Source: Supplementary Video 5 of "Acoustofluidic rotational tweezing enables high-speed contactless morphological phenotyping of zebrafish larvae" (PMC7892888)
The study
The authors build a fluid channel on a chip in which sound waves drive a vortex meant to turn anaesthetised zebrafish larvae without contact, so that they can be imaged from several sides and modelled in 3D.

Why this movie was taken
It shows the semi-automated flow setup used on batches of larvae. The caption says the fish are ethanol-exposed (in the paper, 1.5% ethanol from 4 dpf for 24 h, imaged at 5 dpf). The line is Tg(fabp10:DsRed; ela3l:GFP); DsRed marks the liver and GFP the pancreas. According to the text this imaging used DsRed fluorescence, so signal should come from the liver and the rest of the body may be dark. Single panel, upright microscope; the paper lists a 2.5x objective. Printed arrows give the directions of loading (orange, leftward) and unloading (blue, rightward). The number at lower left runs from 1 to 10, probably the larva count (not stated). Played at x2 speed; the clock runs from 0 to about 3 min 7 s. Scale bar 1000 µm.

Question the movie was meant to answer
How does the fluorescent signal move and change in appearance while each larva is in the field, and does this differ between larvae?

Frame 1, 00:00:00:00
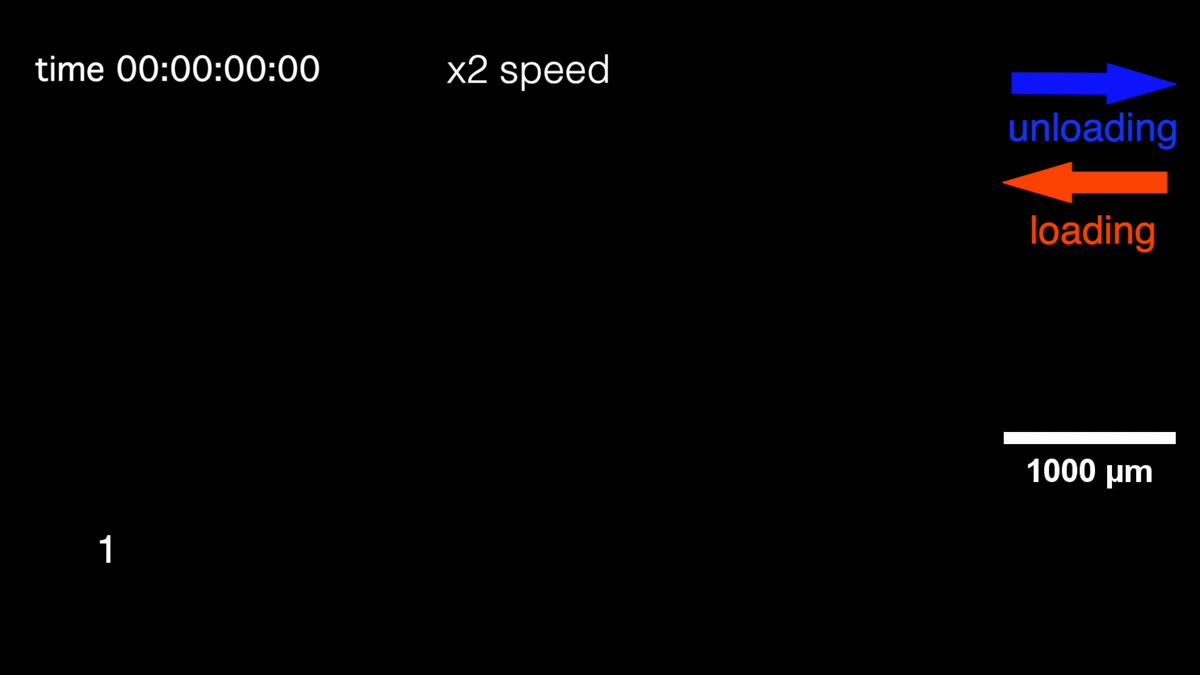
The system is the liver of a 5 dpf zebrafish larva, carried inside an anaesthetised body that cannot swim or right itself. By this age hepatocytes are working metabolic cells, and they use the promoter of fabp10, a liver fatty-acid-binding protein gene, to make DsRed, so the reporter marks hepatocyte mass. In larvae generally, the liver lies ventrally behind the heart, beside the gut and yolk remnant, with a larger left lobe. Because it is asymmetric, its outline should depend on which flank faces the objective as the larva rolls about its long axis.

Hepatocytes also oxidise ethanol, and in other larval studies acute exposure causes fat accumulation and liver enlargement. These fish had a day of ethanol, but without untreated controls here, size or shape cannot be assigned to it. Growth and DsRed turnover take hours or longer, so changes within seconds should mostly report transport, rotation, tissue overlying the liver or focus, while differences between larvae could also reflect liver size or reporter level.

At clock zero no DsRed-expressing liver is in view: the field is dark although the counter reads 1. The first larva has probably not been loaded, though its unlabelled body would be invisible anyway, so only the liver's absence is certain.

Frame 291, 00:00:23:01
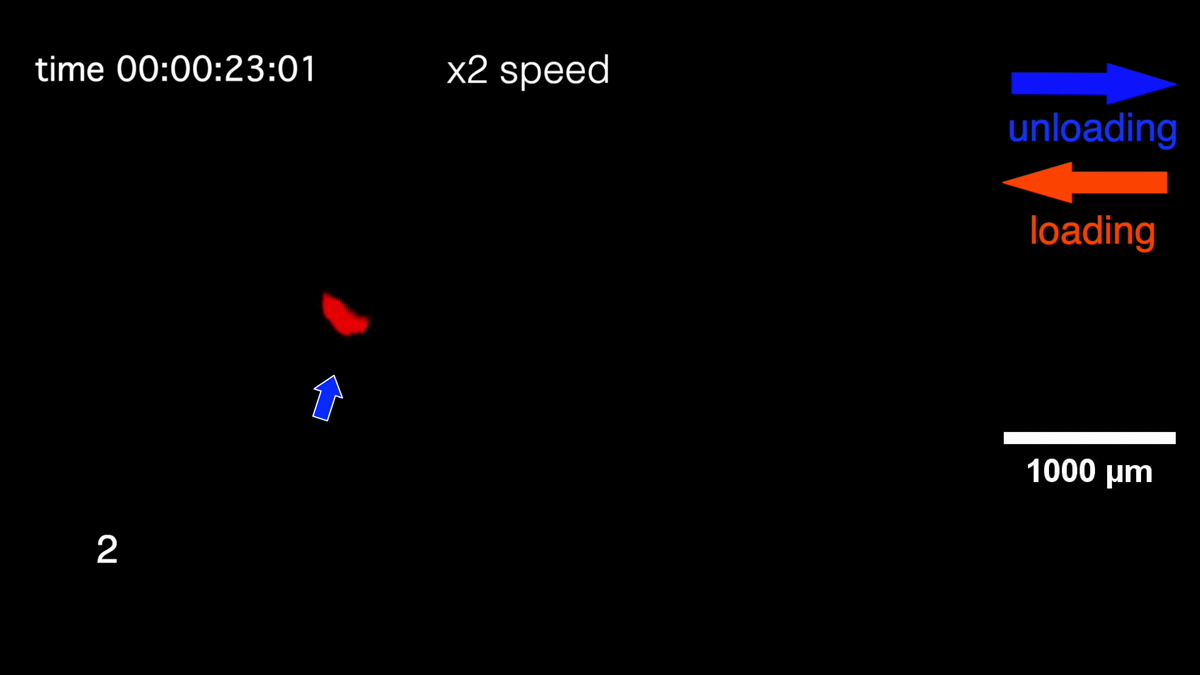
Two larvae in turn are loaded, and each begins to roll only after it has been carried in. Larva 1's weakly DsRed-positive liver arrives in the loading direction at 1.6–1.9 s, keeps one aspect for under a second, then cycles between a slim streak, a rounded oval and a nearly dark view while swinging about 0.27 mm across the channel. The same views recur roughly every 0.8 s until 13 s, about a dozen times. Hepatocytes cannot make and lose DsRed that fast, so a liver lying off the body axis is being turned past the objective, with other tissue or pigment probably hiding it on the dark side. Larva 1 is then swept about 4 mm in the unloading direction within 0.3 s and leaves the field.

Larva 2 enters at 20 s with a far brighter, bent liver about 0.3 mm long. It travels some 3.6 mm inward, with nearly one aspect after the first view, drifts back about 1 mm and starts to change tilt and outline near 22 s. Being carried by the flow therefore does not by itself spin a larva; a separate torque, probably the acoustic vortex, begins later, although the drive is not visible.

Larva 1 never approached larva 2's brightness through many turns, so an unlucky viewing side does not explain the gap. More hepatocyte mass, more reporter or better focus could; ethanol exposure was shared.

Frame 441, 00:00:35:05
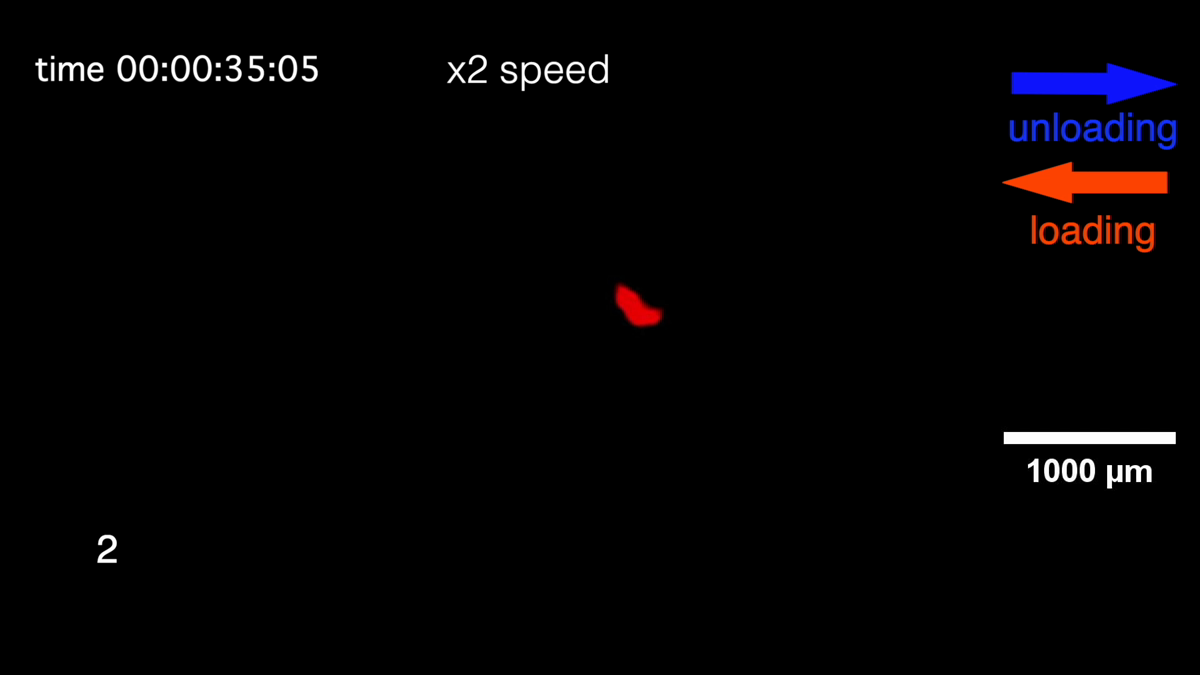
Larva 2 spins steadily about its long axis, so its liver passes the objective again and again. The DsRed-positive organ runs through a fixed series: a bright bent bar, a broad wedge with a detached small patch, a dimmer banded and broken view, a wedge of opposite tilt, then the bent bar again. The series repeats about every 1.1 s, some ten times between 24 and 34 s, while the organ swings about 0.24 mm across the channel. The views met on the way across differ from those on the way back and always come in the same order, so this is one-way turning, not rocking.

The gaps and bands return at the same point in every turn, so they are fixed features, probably melanophores or other tissue over particular lobes, or spaces between lobes, and not hepatocyte damage. Summed DsRed changes roughly twofold within a turn yet keeps returning close to its earlier peaks, so the dim views are not bleaching.

The spinning leaves the body almost in place until 34.5 s, when the liver, bent and whole, moves about 1.6 mm in the unloading direction as flow begins to carry the larva out. Because one liver varies this much with orientation, a single view is a poor measure of hepatocyte mass.

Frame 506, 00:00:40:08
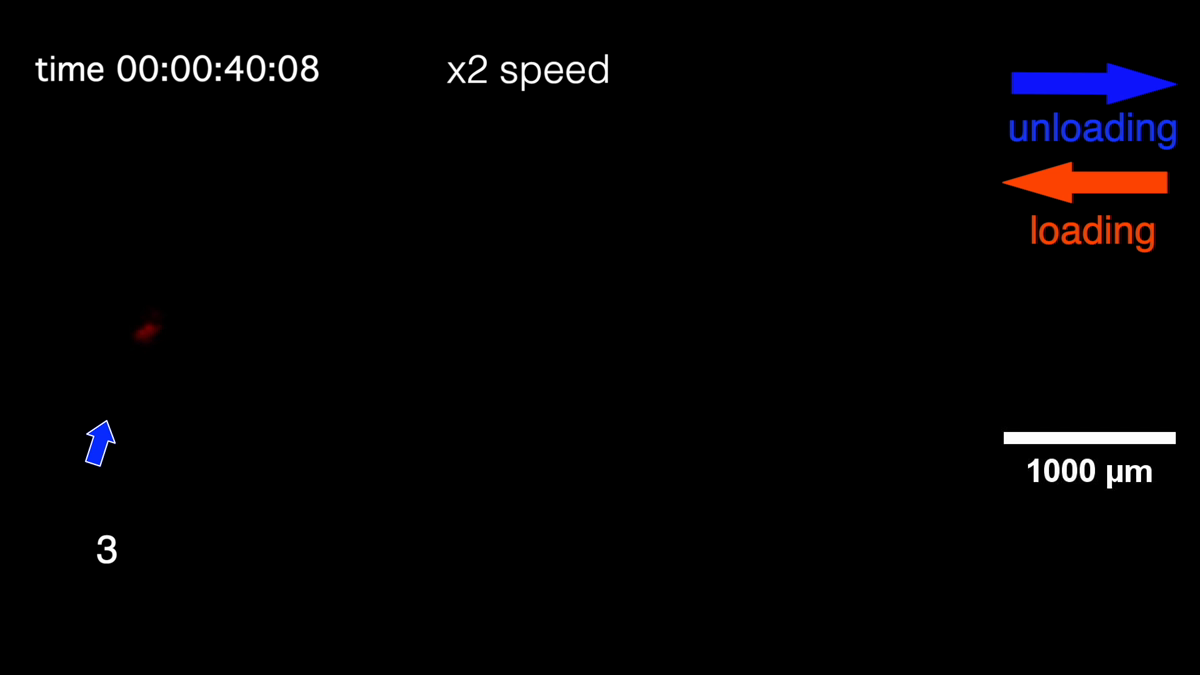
Larva 3 is carried in as a passive body, and its liver enters dim. Larva 2 has just been flushed out: its bright liver was already moving in the unloading direction at 35.2 s and is beyond the field by 35.5 s, so its loss is transport and not hiding by pigment. The channel then shows no hepatocyte signal for about 4 s.

When the counter reads 3, a faint liver travels about 1.9 mm in the loading direction in a third of a second at 39.7–40.0 s, then shifts back slightly. It stays a small patch, roughly 0.12–0.19 mm long, with a fainter extension whose aspect changes a little, so this step is mainly transport with little roll. The brighter part is probably hepatocyte tissue nearer the objective, and the fainter part a deeper or covered lobe. As with larva 1, the dimness could mean low DsRed, a small liver, an obstructed flank or defocus; only rotation to other sides could help separate these.

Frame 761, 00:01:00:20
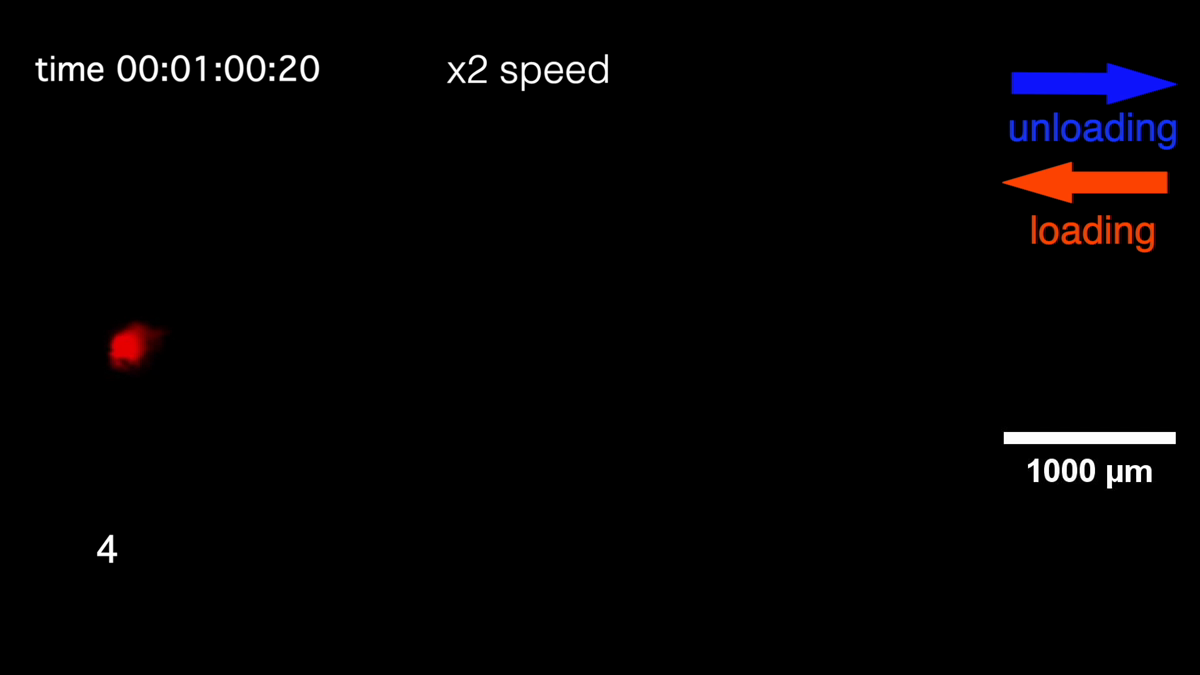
Larva 3 spins about its long axis for some 14 s, so its small liver is shown from all round. After arrival it first brightens sharply at about 41 s to a patch near 0.24 mm with a halo; this never returns at that strength. It then settles near the loading end and cycles about every 0.8 s through a streak, a bright oval, a dim blur and a streak of opposite tilt, swinging 0.25–0.3 mm across the channel as a ventral liver off the body axis would.

Because about fifteen turns leave the organ near 0.15 mm and weak, an obstructed flank is no longer a good explanation. Low DsRed or little hepatocyte mass is more likely, but the single bright spell at a slightly different position warns that depth or focus at the holding site may also cut the signal. From 55 s the liver moves in the unloading direction, slowly and then over 0.8 mm in a third of a second, and it is gone by 56 s.

Larva 4 is then carried in at 60 s and presents a much brighter liver, about 0.3 mm across, in nearly the same place and at first with a nearly constant aspect. Its dense core and fainter extension probably represent hepatocyte tissue at different depths. Ethanol-exposed siblings thus differ strongly, for reasons not resolved here.

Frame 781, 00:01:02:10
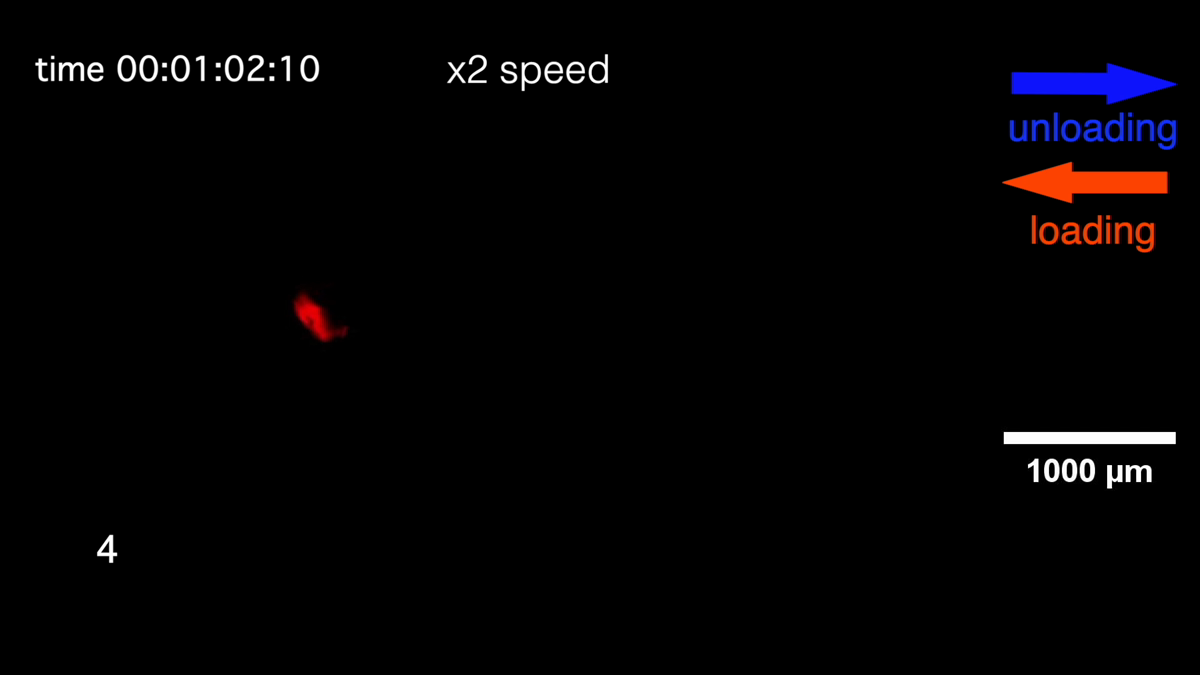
Larva 4 starts to turn just as it shifts about 1.1 mm in the unloading direction, so its liver is presented from several sides within about two seconds. The DsRed-positive hepatocyte mass holds still with one aspect at first, travels fastest just after 1:01, then almost stops by 1:02; the larva has been repositioned and not cleared from view.

During the move the broad liver becomes dim and patchy, narrows to a crescent, brightens into a bent wedge about 0.35 mm long, then shows a small dark gap. The organ also swings across the channel and partly back, as an off-axis ventral liver would during a roll. The dim stage probably reflects overlying pigment or tissue, and the crescent an edge-on view; motion blur or defocus may add to both.

The series resembles larva 2's, with which it shares the order of a broken view, a crescent and a bright wedge, so viewing side again explains the signal change. Larva 2 also drifted back from the loading end as its roll began. Roll and shift start together here, so these frames alone cannot say whether the flow or an acoustic vortex turns the body.

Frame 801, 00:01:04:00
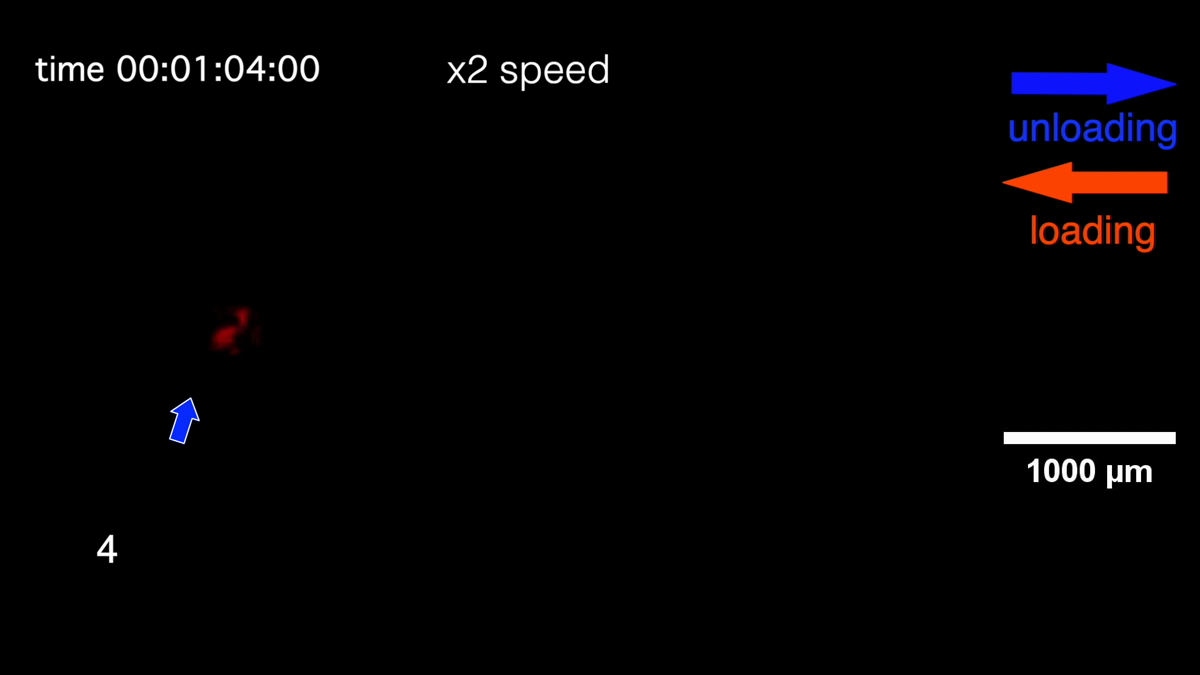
Larva 4 keeps spinning about its long axis, so that its liver passes through a full turn in about 1.3 s on the printed clock. The DsRed-positive organ changes from a bright wedge with a small gap to dim patches, then to a wedge tilted the other way, a crescent, the gapped wedge again and finally dim patches. Because the views recur in the same order and do not reverse, this is one-way rotation and not rocking. The recurrence also makes it likely that the gap and patches are fixed features of the liver or its overlying tissue.

The larva shifts back and forth along the channel, ending about 0.5 mm toward the loading side. Rolling therefore continues without steady transport, which favours a vortex-driven torque over dragging by the flow, although acoustic drive is not visible. A small pointer now marks the liver, as it did during the rotation of larvae 1 to 3.

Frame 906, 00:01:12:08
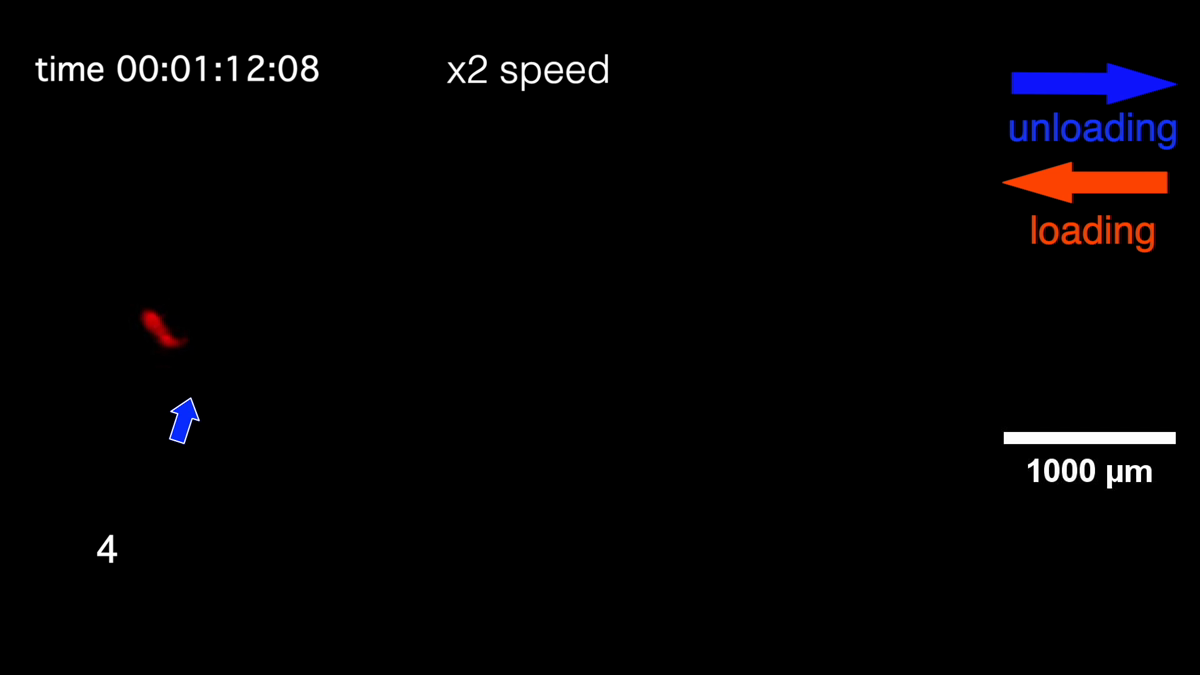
Larva 4 turns steadily, close to once a second, while its body drifts about 0.4 mm in the loading direction, slowly at first and faster after 1:10. Its DsRed-positive liver repeats three stages over and over, about eight times in all: dim patches, a broader banded mass with an open notch, and a bright gapped wedge. Their fixed order shows one-way turning, and their near-exact return supports fixed anatomy, probably pigment or other tissue over particular lobes.

The three stages then change gradually: the patches become a bright cap with faint lobes, the notched mass a full, broad one, and the wedge a bright, bent bar by 1:12. A small mismatch between turning rate and sampling would present slightly different sides each time, so no reshaping by hepatocytes is needed. A flattened lobe seen edge-on could look narrow and bright because the objective views through more hepatocyte tissue. Peak DsRed at the end matches or slightly exceeds the start, which argues against lasting bleaching.

Spinning without net unloading-direction movement again separates the torque that turns the larva from the flow that carries it.

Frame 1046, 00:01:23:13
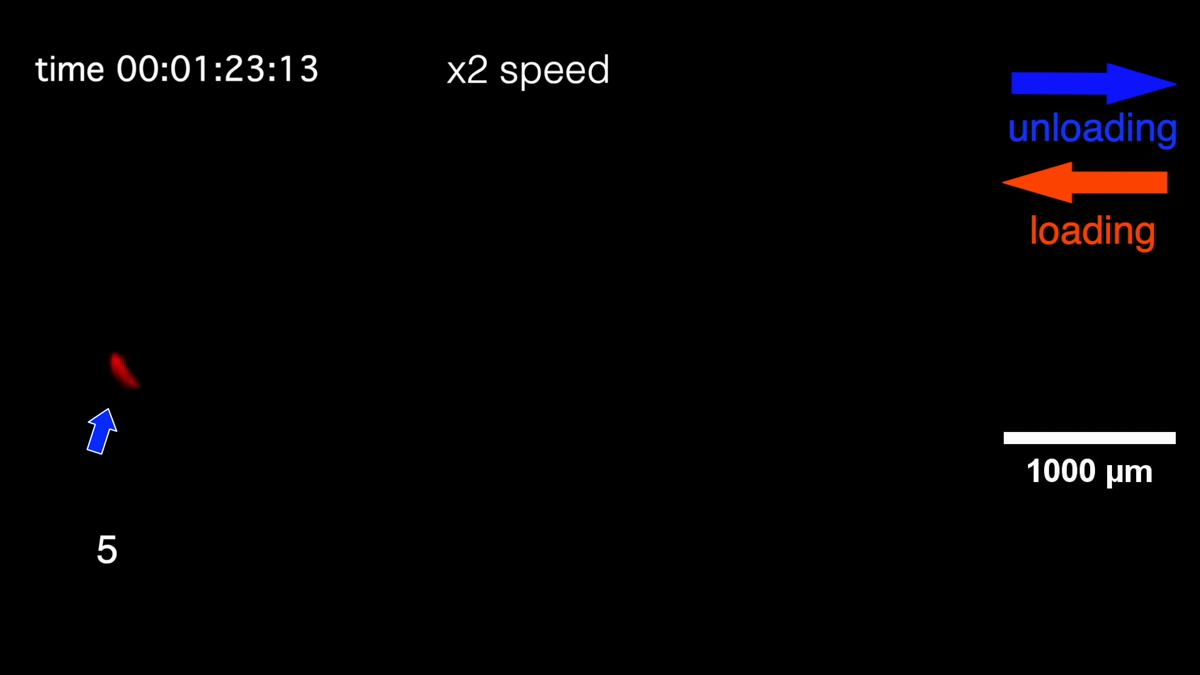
Larva 4, still rolling through wedge, broad mass and crescent, is flushed out, and larva 5 replaces it. At 1:15 larva 4's liver is carried about 1.5 mm in the unloading direction and is gone by 1:16, so the exit is visible transport.

Larva 5 comes in at 1:20 as a passive body. Its liver travels about 3.2 mm in the loading direction within a second and stops, keeping the same slim bar, about 0.25 mm long, and the same tilt for 1.6 s. At 1:22, with the larva already parked, the liver shifts 0.2 mm back and then turns into a compact patch, a beaded streak of opposite tilt and a dim broad view before returning to the slim bar by 1:23.5. Loading flow moves the larva without spinning it, and the roll starts only once it is in place, which fits a torque switched on after loading, probably the acoustic vortex.

Its DsRed is clearly stronger than in larva 1 and in nearly all views of larva 3. The slim bar was only one side: a flattened lobe seen edge-on would look this way, so a slim view does not show a small liver.

